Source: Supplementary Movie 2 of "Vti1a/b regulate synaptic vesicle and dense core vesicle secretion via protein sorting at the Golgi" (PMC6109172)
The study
The authors culture hippocampal neurons from mouse embryos lacking both Vti1a and Vti1b and examine vesicle secretion and protein trafficking.

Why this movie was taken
It is a live assay of dense-core vesicle secretion in single neurons about 14 days in vitro. Neurons express NPY-pHluorin, a dense-core vesicle cargo reporter that is quenched in acidic vesicles and fluoresces when pH rises, for example on fusion. Neurons are field-stimulated electrically (16 trains of 50 action potentials at 50 Hz), then superfused with NH4+, which neutralises vesicle pH and makes the labelled pool visible. Four panels: DHZ (double heterozygote control, top left), DKO (double knock-out, bottom left), DKO + Vti1a (top right), DKO + Vti1b (bottom right); the last two are DKO neurons re-expressing one protein. The false colour appears to code intensity. The printed clock runs from 00:00 to 01:24 (apparently min:s); an NH4 label marks the final superfusion. The paper gives 2 Hz acquisition for this assay. Scale bar 5 µm.

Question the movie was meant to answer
When and where does NPY-pHluorin signal appear during the recording, and does it differ among the four groups?

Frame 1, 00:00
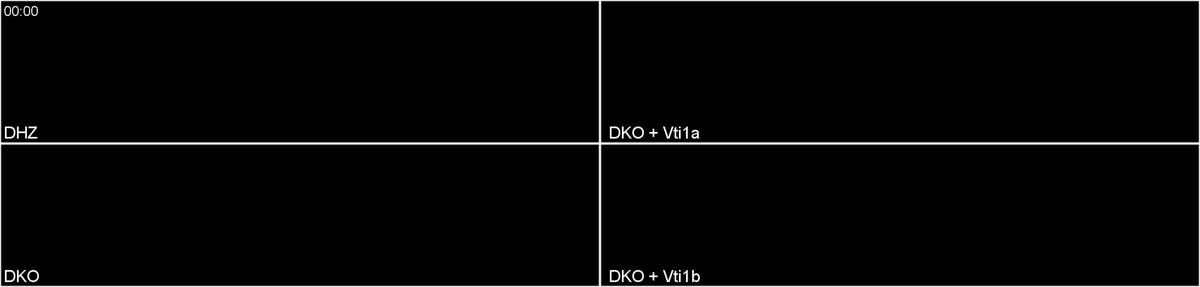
Hippocampal neurons package neuropeptides such as NPY into dense-core vesicles at the trans-Golgi network, acidify them with a proton pump, and carry them along axons and dendrites. In other work, bursts of action potentials open calcium channels, and the calcium rise drives SNARE-mediated fusion of a small fraction of these vesicles, usually needing prolonged high-frequency firing. Vti1a and Vti1b are SNAREs best known from traffic between endosomes and the Golgi, so losing both could reduce secretion indirectly, by impairing how vesicles are made or loaded, or more directly, by impairing release. The assay tests both: the stimulus trains ask how many vesicles fuse, and NH4+ then reveals how many labelled vesicles the neurite holds. Re-expressing either protein asks whether one suffices.

At the clock's zero, before any visible response, all four groups are dark, with no neurite outline and no puncta. This fits a resting state in which NPY-pHluorin is protonated and quenched inside acidic vesicles, with no fusion detectable. Darkness does not tell us that vesicles are present, however: an empty neurite would look the same, and the display scaling or background subtraction may hide weak resting fluorescence. The groups therefore cannot yet be distinguished.

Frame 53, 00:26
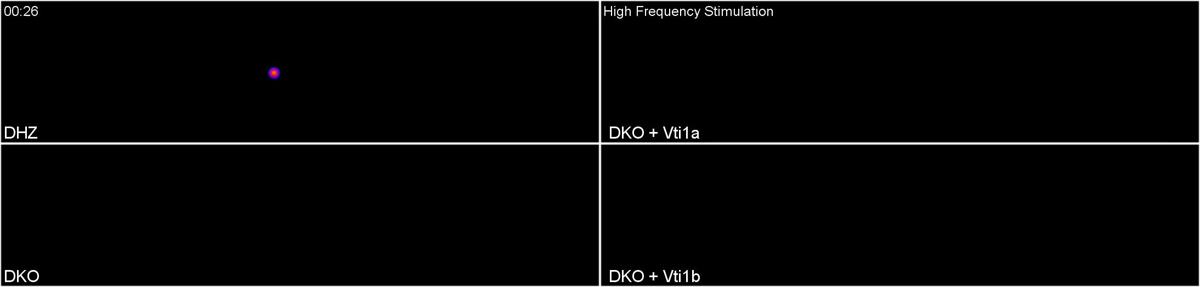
Firing has now probably driven a dense-core vesicle in the control (DHZ) neuron to fuse: one compact NPY-pHluorin spot stands out in a neurite that stayed dark for the first 25 s, and it appears about a second after the stimulation label comes on. The likely sequence is calcium entry, SNARE-mediated opening of a fusion pore, and escape of protons, which unquenches the reporter while cargo is still at the site. The long silent baseline followed by this timing favours evoked fusion, although one spontaneous event or a non-fusion alkalinisation remains possible. The isolated spot fits one vesicle or a small cluster and the sparse release known from other dense-core vesicle work. It is too new to tell whether NPY is leaving or the pore will reseal.

The DKO neuron and both rescues have shown no clear signal so far, and nothing rose visibly above the display floor in any group before the label. One spot cannot establish a secretion defect or failed rescue. Too few labelled vesicles would look the same as blocked fusion.

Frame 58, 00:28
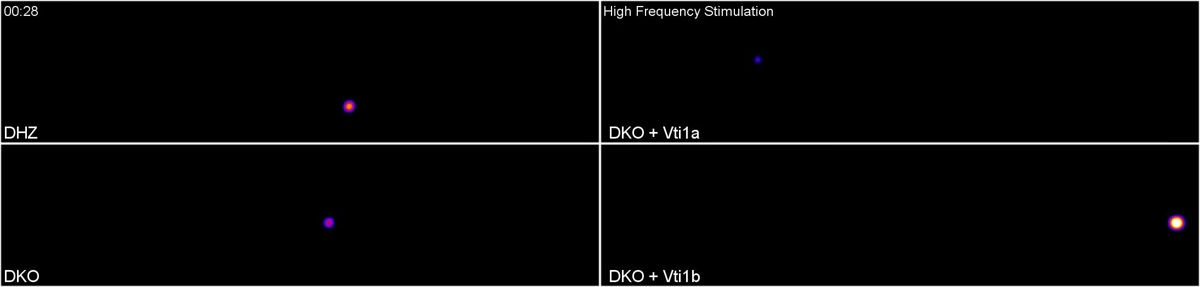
All four neurons now appear able to fuse dense-core vesicles during the stimulation, including the DKO, so losing both Vti1 proteins does not abolish exocytosis. This weakens any reading of the DKO's earlier silence as a complete block, although fewer events or less cargo per vesicle remain possible.

In the control, the first NPY-pHluorin spot shrinks and is gone within about a second of appearing. That is fast for resealing and reacidification, so NPY probably escaped through the pore and diffused away. About 1.5 s later a second spot lights up elsewhere, most likely another vesicle.

The Vti1b-rescue spot stays in place and climbs to display saturation over about a second, while the DKO and Vti1a-rescue spots are still brightening. Gradual deprotonation through a narrow pore, or successive fusions at one site, could explain this, but any temporal smoothing would mimic it. With one event each, their differing brightness may reflect cargo load or timing rather than genotype.

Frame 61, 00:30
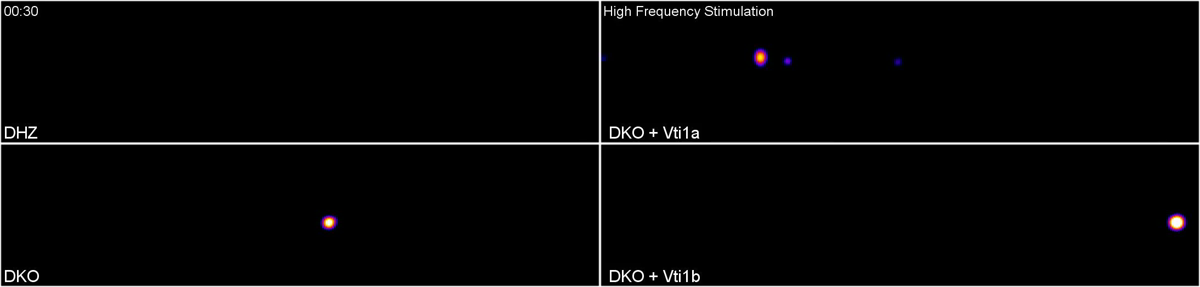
The Vti1a-rescued neuron is now probably releasing from several dense-core vesicles in quick succession. Its first site keeps brightening and elongates slightly, perhaps as a close neighbour fuses or cargo spreads. Two weaker sites switch on within about a second, roughly in line with it as expected along one neurite; the farther one is already dimming, while the nearer is still rising. Near-synchronous recruitment fits calcium rising along the whole stretch.

The control's second site peaks and is gone within about 1.5 s, again favouring rapid NPY loss over reacidification. Its near-symmetrical rise and fall could also reflect temporal smoothing.

The DKO site climbs steadily to near saturation, so a vesicle lacking both Vti1 proteins can still give a strong signal. The Vti1b-rescue site stays saturated: cargo may be held behind a narrow pore or in a resealed vesicle not yet reacidified, or dissolving slowly, but saturation hides partial loss. These few events cannot tie duration to genotype.

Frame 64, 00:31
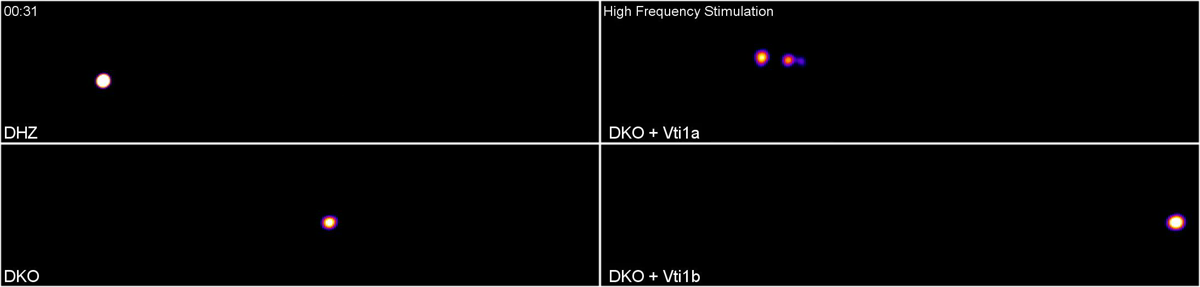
The control neuron has another strong event, probably fusion of a heavily loaded dense-core vesicle or of several vesicles at one site. NPY-pHluorin goes from dark to saturated within about half a second, and over the next second its footprint roughly doubles. Because the peak is clipped by the display, that widening probably means the signal is still rising, through slower pH equilibration, further fusion, cargo spread or temporal smoothing. Unlike the control's earlier brief events, this one has not begun to fade, so one genotype can produce signals of quite different size and possibly duration.

In the Vti1a-rescued neuron, the second site keeps brightening and a weak satellite appears about 1 µm beside it. A neighbouring vesicle fusing is likely, though local spread of cargo is possible. The farther site goes dark and a very faint one at the end of the imaged stretch lasts only about 1.5 s, both brief events, while the first site peaks and starts to dim.

The DKO site has stopped climbing with its core at display saturation, as has the Vti1b-rescue site, so their apparent steadiness could hide changes. Retained NPY in a neutral lumen would fit both, as would cargo deposited on the surface, which other work regards as the usual basis of persistent NPY-pHluorin signals (PMC5814729). Prolonged signals thus occur with or without Vti1 re-expression.

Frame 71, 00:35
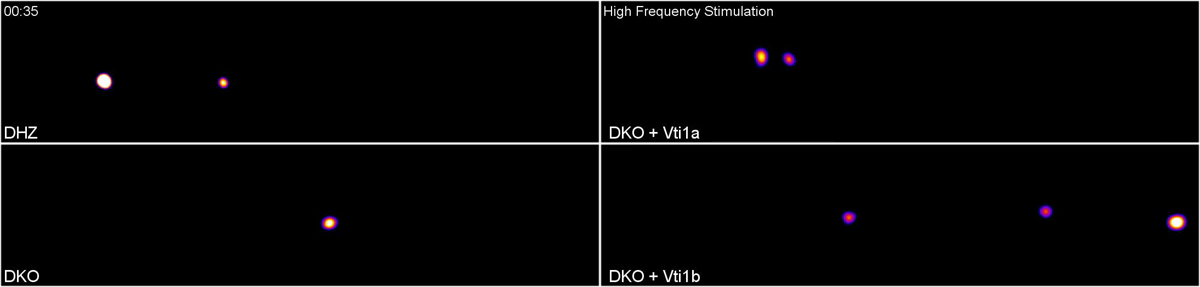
The Vti1b-rescued neuron is now probably recruiting more dense-core vesicles: two dark stretches well away from its first site light up within about a second of each other. The earlier one has already levelled off at moderate brightness, while the later one is still growing. Their close timing in separate places fits a shared trigger such as stimulus-driven calcium entry, though the frames do not show individual trains.

The control also gains a new site within half a second. Its strong event stays saturated at the core, but the footprint widens until about 34 s and then begins to narrow, so the signal may already be declining beneath the display ceiling. Having lasted about four seconds, that event shows that long signals also occur in control neurons, so persistence alone is not a sign of Vti1 loss.

In the Vti1a-rescued neuron, the satellite brightens and then vanishes within about three seconds, while its neighbour brightens slightly and then dims without disappearing. These separate time courses favour two vesicles over cargo spreading from one. NPY loss or resealing with reacidification could explain the satellite's fade.

The DKO site holds steady with no new site, a hint of sparser release, but one neuron over four seconds cannot establish it.

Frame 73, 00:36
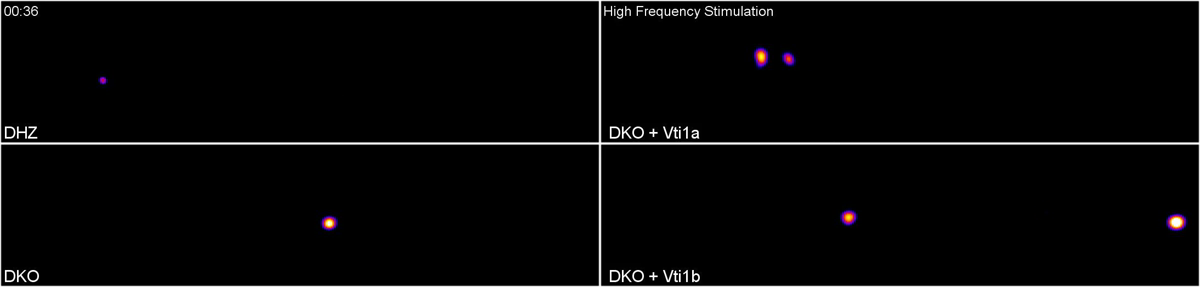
The control neuron is now probably losing NPY from its strong site. The spot had been narrowing at saturation since about 34 s; now it shrinks quickly, drops out of saturation to a faint remnant within half a second, and so completes a loss spread over about two seconds. The apparent plateau and sudden collapse are partly made by the display's ceiling and floor. A progressive fall fits cargo escaping through an open or widening pore, and resealing with reacidification over a few seconds is also possible. The control's newer site vanishes in the same interval after about a second, another brief event. Two separate sites fading together may be coincidence, but a shared cause such as a focus change cannot be excluded.

In the Vti1b-rescued neuron, the two recently recruited sites part ways: one keeps brightening, while the other fades to dark within a second. Release onset may therefore be shared, but signal duration is set locally, vesicle by vesicle.

The DKO site and both Vti1a-rescue sites barely change. The DKO's lone event outlasts the control's, but one event cannot show that Vti1 loss slows cargo release.

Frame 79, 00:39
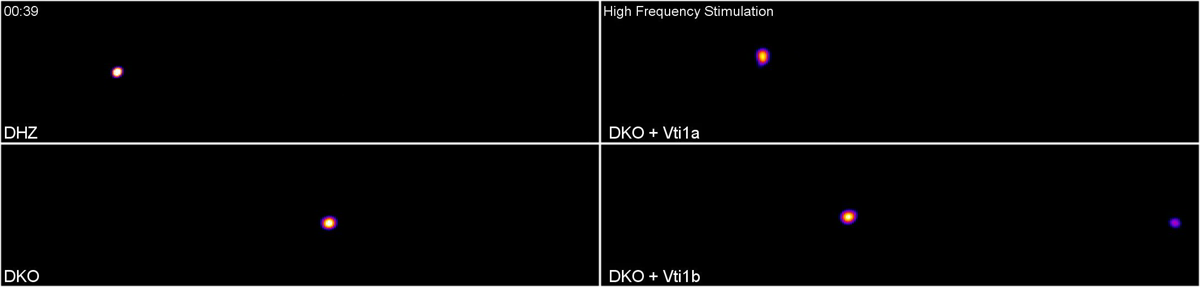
The Vti1b-rescued neuron's first release site is now probably losing its NPY or resealing and reacidifying. After roughly ten seconds, mostly at saturation, its signal shrinks and then falls to a faint spot over about 1.5 s, without spreading or moving. The course is much like the loss of the control's strong event, a shrinking saturated core followed by a quick fall, so speed gives no reason to assign the two different mechanisms. The same neuron's newer site climbs to near saturation, so the loss is local to one site.

The Vti1a-rescued neuron's second site also fades out, over about 1.5 s, while its first persists.

The control's remnant disappears, and after about two dark seconds a separate site about 1 µm away jumps to saturation within half a second, probably another vesicle fusing. Its sharp appearance weakens a lasting focus change as the cause of the earlier paired fading.

The DKO site stays bright, its core at display saturation, with no new site. Long signals can end with Vti1b or Vti1a present, but one persistent DKO event still cannot establish impaired cargo release.

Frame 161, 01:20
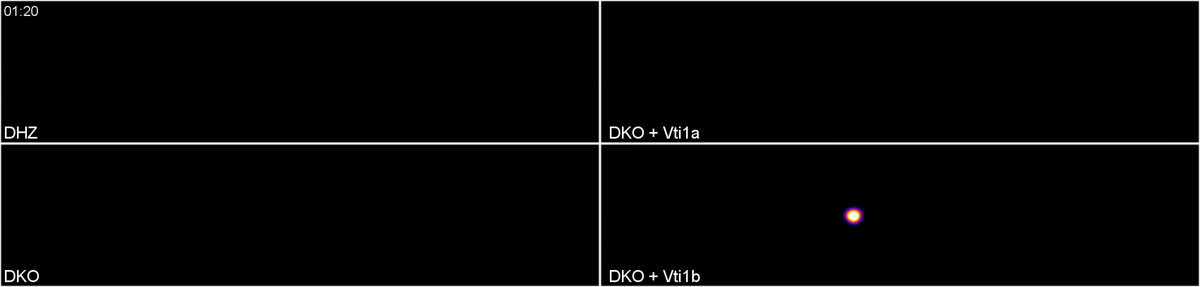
The neurons have probably stopped recruiting dense-core vesicles as firing ended. The stimulation label goes off at about 49 s, after the 24 s that 16 such trains take in this lab's protocol (PMC7890040). The last new site, a faint one in the Vti1b-rescued neuron, appears at 40 s, and none appears in any group afterwards, which supports activity-driven release.

The DKO site, the Vti1a-rescue first site and that faint Vti1b-rescue site, in separate neurons, all dim between about 47 and 52 s, close to the end of firing. Fresh fusion at each site may have been topping up the signal, though coincidence is possible. The Vti1a and DKO sites then hold a lower level, with some fluctuation, before being lost: the Vti1a site over about two seconds by 69 s, and the DKO site, after brightening slightly, within about 1.5 s by 80 s. Both losses look stepwise, more like late release of a retained deposit or reacidification than steady leakage. The faint Vti1b site is gone by about 56 s. The Vti1b neuron's strong site brightens to saturation and persists, so its cargo, in a lumen or on the surface, probably remains at neutral pH.

The control's last event ended by 41 s after about two seconds. Yet events lasting 40 s or more occur in the DKO and both rescues, weakening any link between persistence and Vti1 loss. NH4+ could reveal whether darkened sites retain acidic NPY.

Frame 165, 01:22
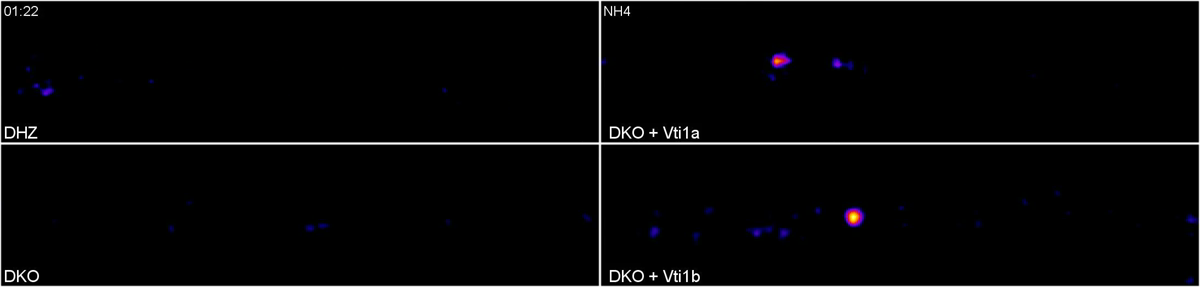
NH4+ is now unmasking the reserve of dense-core vesicles that stayed acidic during stimulation. Neutral NH3 crosses membranes and binds protons in the vesicle lumen, so NPY-pHluorin is unquenched without fusion. As the NH4 label appears, and within half a second of otherwise dark neurites, previously dark stretches of all four neurons show several puncta at once, unlike the isolated fusion events. Much of the earlier darkness therefore hid loaded, acidic vesicles rather than empty neurites.

The control neuron shows a small cluster plus scattered puncta, the Vti1a-rescued neuron a bright patch with weaker neighbours, and the Vti1b-rescued neuron many faint puncta. The DKO puncta are few and the faintest, an early hint of less cargo per vesicle or fewer vesicles. However, these are single neurites, and neutralisation is only beginning.

The Vti1b neuron's persistent site does not brighten; its core drops out of saturation and its edge widens slightly. Cargo loss, spreading or a small focus shift on superfusion could dim it. The absence of a gain fits cargo already at neutral pH, though the previous saturation limits the comparison.

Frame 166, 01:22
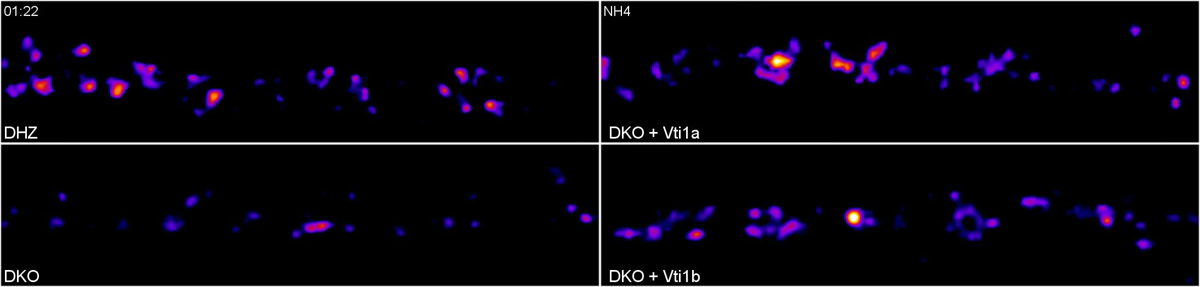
NH3 has now neutralised many more acidic vesicles within about half a second, so the neurites reveal a reserve far larger than the few sites that lit up during firing. This fits dense-core vesicle release that uses only a small fraction of the stock, though NPY-pHluorin in other acidic organelles would also be unmasked.

The control neurite fills with bright puncta and clusters, as do both rescues. The DKO neurite brightens too, but its puncta stay fewer and mostly dim, apart from one elongated cluster. This strengthens the hint that Vti1 loss leaves fewer vesicles, less NPY per vesicle, or both, and that either protein can restore the pool. Expression differences or slower NH4+ arrival could contribute, and each group is one neurite.

In the Vti1b-rescued neuron, a ring of puncta probably marks vesicles around a swelling or organelle. Its persistent site brightens slightly at the core, so the earlier dimming was not sustained; the gain is small beside its neighbours', still consistent with mostly neutral cargo.

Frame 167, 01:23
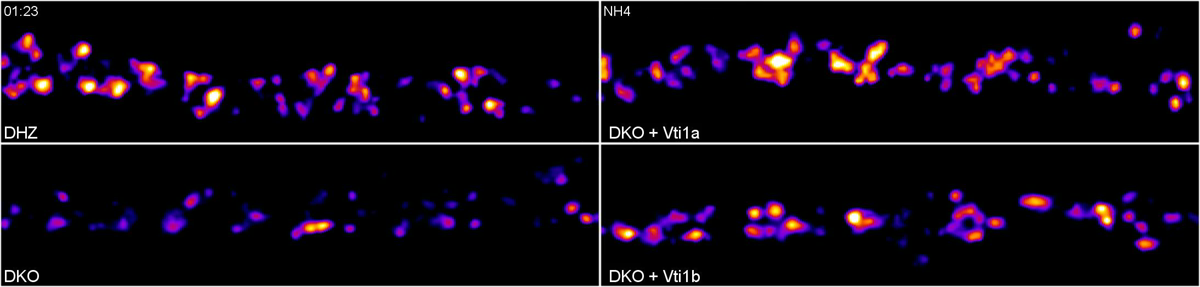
The vesicle lumens are still moving toward neutral pH, so NH3 keeps unquenching NPY-pHluorin in vesicles that never fused. In all four neurons, sites already visible brighten in place over about half a second, and weaker ones appear between them, probably vesicles with less cargo crossing the display threshold. Vesicle movement would not produce this; clusters merge as adjoining puncta brighten.

The control and both rescues now hold many bright clusters, some near saturation. The DKO neurite brightens in step, yet most of its puncta stay dim and only the elongated cluster becomes strong. Because it is clearly responding without catching up, delayed NH4+ arrival becomes a less likely full explanation, and less NPY per vesicle or fewer vesicles more likely. Reporter expression remains an alternative in single neurites.

In the Vti1b-rescued neuron, the persistent site's core gains little while a neighbour lights up beside it, still fitting already-neutral cargo. The ring brightens around a dark centre, so its middle probably lacks labelled vesicles.

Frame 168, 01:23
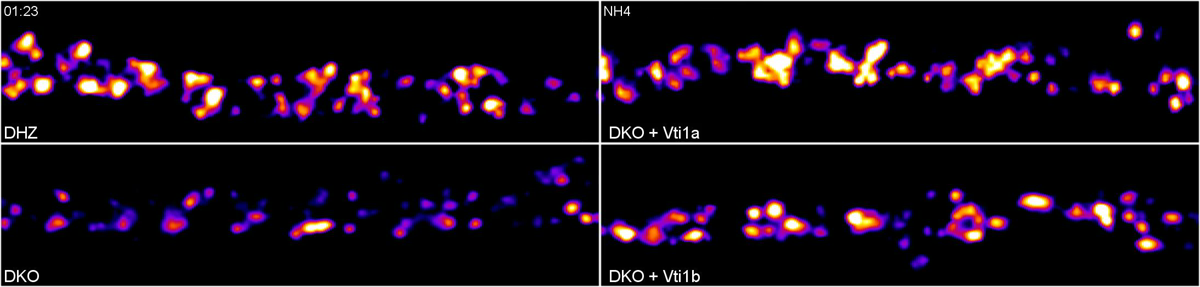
Neutralisation has not yet levelled off. Over roughly half a second, NPY-pHluorin puncta brighten in place in all four neurons and bridge into larger patches, still as expected from NH3 raising pH in stationary vesicles. Many control and rescue clusters now saturate, so these three groups can no longer be ranked by peak brightness, and their lead over the DKO is probably understated.

The DKO neurite is the more informative one. Several very faint puncta emerge from stretches that looked empty, while existing ones brighten modestly and only the elongated cluster saturates. Some of the apparent shortage of DKO vesicles was therefore a detection limit, which shifts the balance toward less NPY per vesicle, though fewer vesicles or lower reporter expression could still contribute. Less cargo would also make individual DKO fusions harder to see, so its single detected event may undercount release.

In the Vti1b-rescued neuron, the persistent site has merged with its brightening neighbour, so it no longer tests whether its own cargo was already neutral.

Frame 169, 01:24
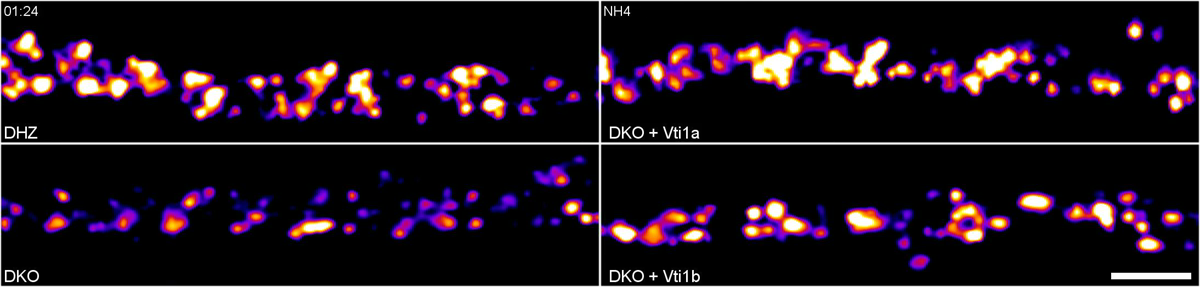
The vesicle pool is now more fully unmasked, but NH3 is still raising lumenal pH as the recording reaches its last clock time. Over this final half second, NPY-pHluorin puncta brighten in place and few new sites appear, so most detectable vesicles had already crossed threshold. In the control, dim and intermediate puncta gain most, while saturated ones only broaden, partly a display limit. With the signal still climbing and no plateau visible, these signals are a lower bound on the pool.

The DKO neurite now shows puncta along most of its length, about as many separable ones as the other groups, yet apart from the elongated cluster and two spots at one end they remain much dimmer than those in the control or either rescue. In this neurite that favours less NPY per vesicle over a mainly missing vesicle population, though merging hides puncta in the brighter groups and prevents reliable counting. In other work, neurons without Vti1a and Vti1b have both fewer dense-core vesicles and weaker cargo staining, with Vti1a/b needed for cargo sorting and exit at the Golgi (PMC9718741), so both deficits may contribute. Either protein appears sufficient to restore the pool, but single neurites with possibly unequal reporter expression cannot prove it, nor separate a release defect from poor loading.

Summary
Hippocampal neurons store NPY in acidic dense-core vesicles, where NPY-pHluorin is quenched. Firing presumably raises calcium and drives SNARE-mediated fusion, so protons leave and the reporter lights up. All four neurites stayed dark until the stimulation label came on at 00:25. Isolated sites then appeared: the control's by 00:26 and the others' by 00:28. Five control sites lasted about one to two seconds, apart from one of about five; both rescues recruited several sites, and the DKO showed one. The last new site appeared at 00:40, and none followed the label's end at 00:49. Lingering Vti1a-rescue and DKO sites dimmed around the end of firing, held, and were lost by 01:09 and 01:20, through NPY escape or reacidification, while a Vti1b-rescue site persisted. From 01:22, NH4+ neutralised unfused vesicles and revealed puncta along every neurite, still brightening at 01:24. The DKO's stayed mostly dim, which probably reflects less NPY per vesicle; other work finds both fewer vesicles and weaker cargo staining without Vti1a/b (PMC9718741).

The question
Partly. Signal appears in two ways: at a few scattered sites that start during stimulation (00:26–00:40), and along whole neurites in NH4+ (01:22–01:24). All groups show the first kind. The DKO's single site, against several in the control and both rescues, hints at sparser release, but event numbers are too small and dim fusions could fall below the display floor. The clearest difference is in NH4+: DKO puncta are mostly much weaker, and either Vti1 protein appears to restore the signal (01:22, 01:24). With one neurite per group, unknown expression, saturation and no plateau, the movie illustrates reduced cargo or vesicle number but cannot prove it or isolate a fusion defect.

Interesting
First, the DKO's one event saturates at its core despite the dim pool, and it lies beside that neurite's brightest NH4+ cluster. Sites in the rescues also lie on or near labelled clusters. Well-loaded vesicles may still fuse normally, or detection may favour them. Confidence is low to moderate; mapping many events against pool intensity, with a calcium indicator and a cargo-independent vesicle marker, would test it.

Second, signals last from about one second to over 40 s, even within one neuron, and lingering sites in the DKO and both rescues dim near the end of firing. Other work attributes brief signals to full release or to resealing with reacidification, and persistent ones mostly to cargo left on the surface (PMC5814729). The variation is clear but its mechanism here is not; brief acid pulses, which quench only surface-exposed reporter, and a pH-insensitive cargo tag would separate resealing from NPY retention.

Third, puncta in the Vti1b-rescued neurite form a ring around a dark centre. Vesicles might surround a swelling or large organelle, or the reporter might line an enlarged endosome. Confidence is low; endosomal markers and correlative electron microscopy would decide.

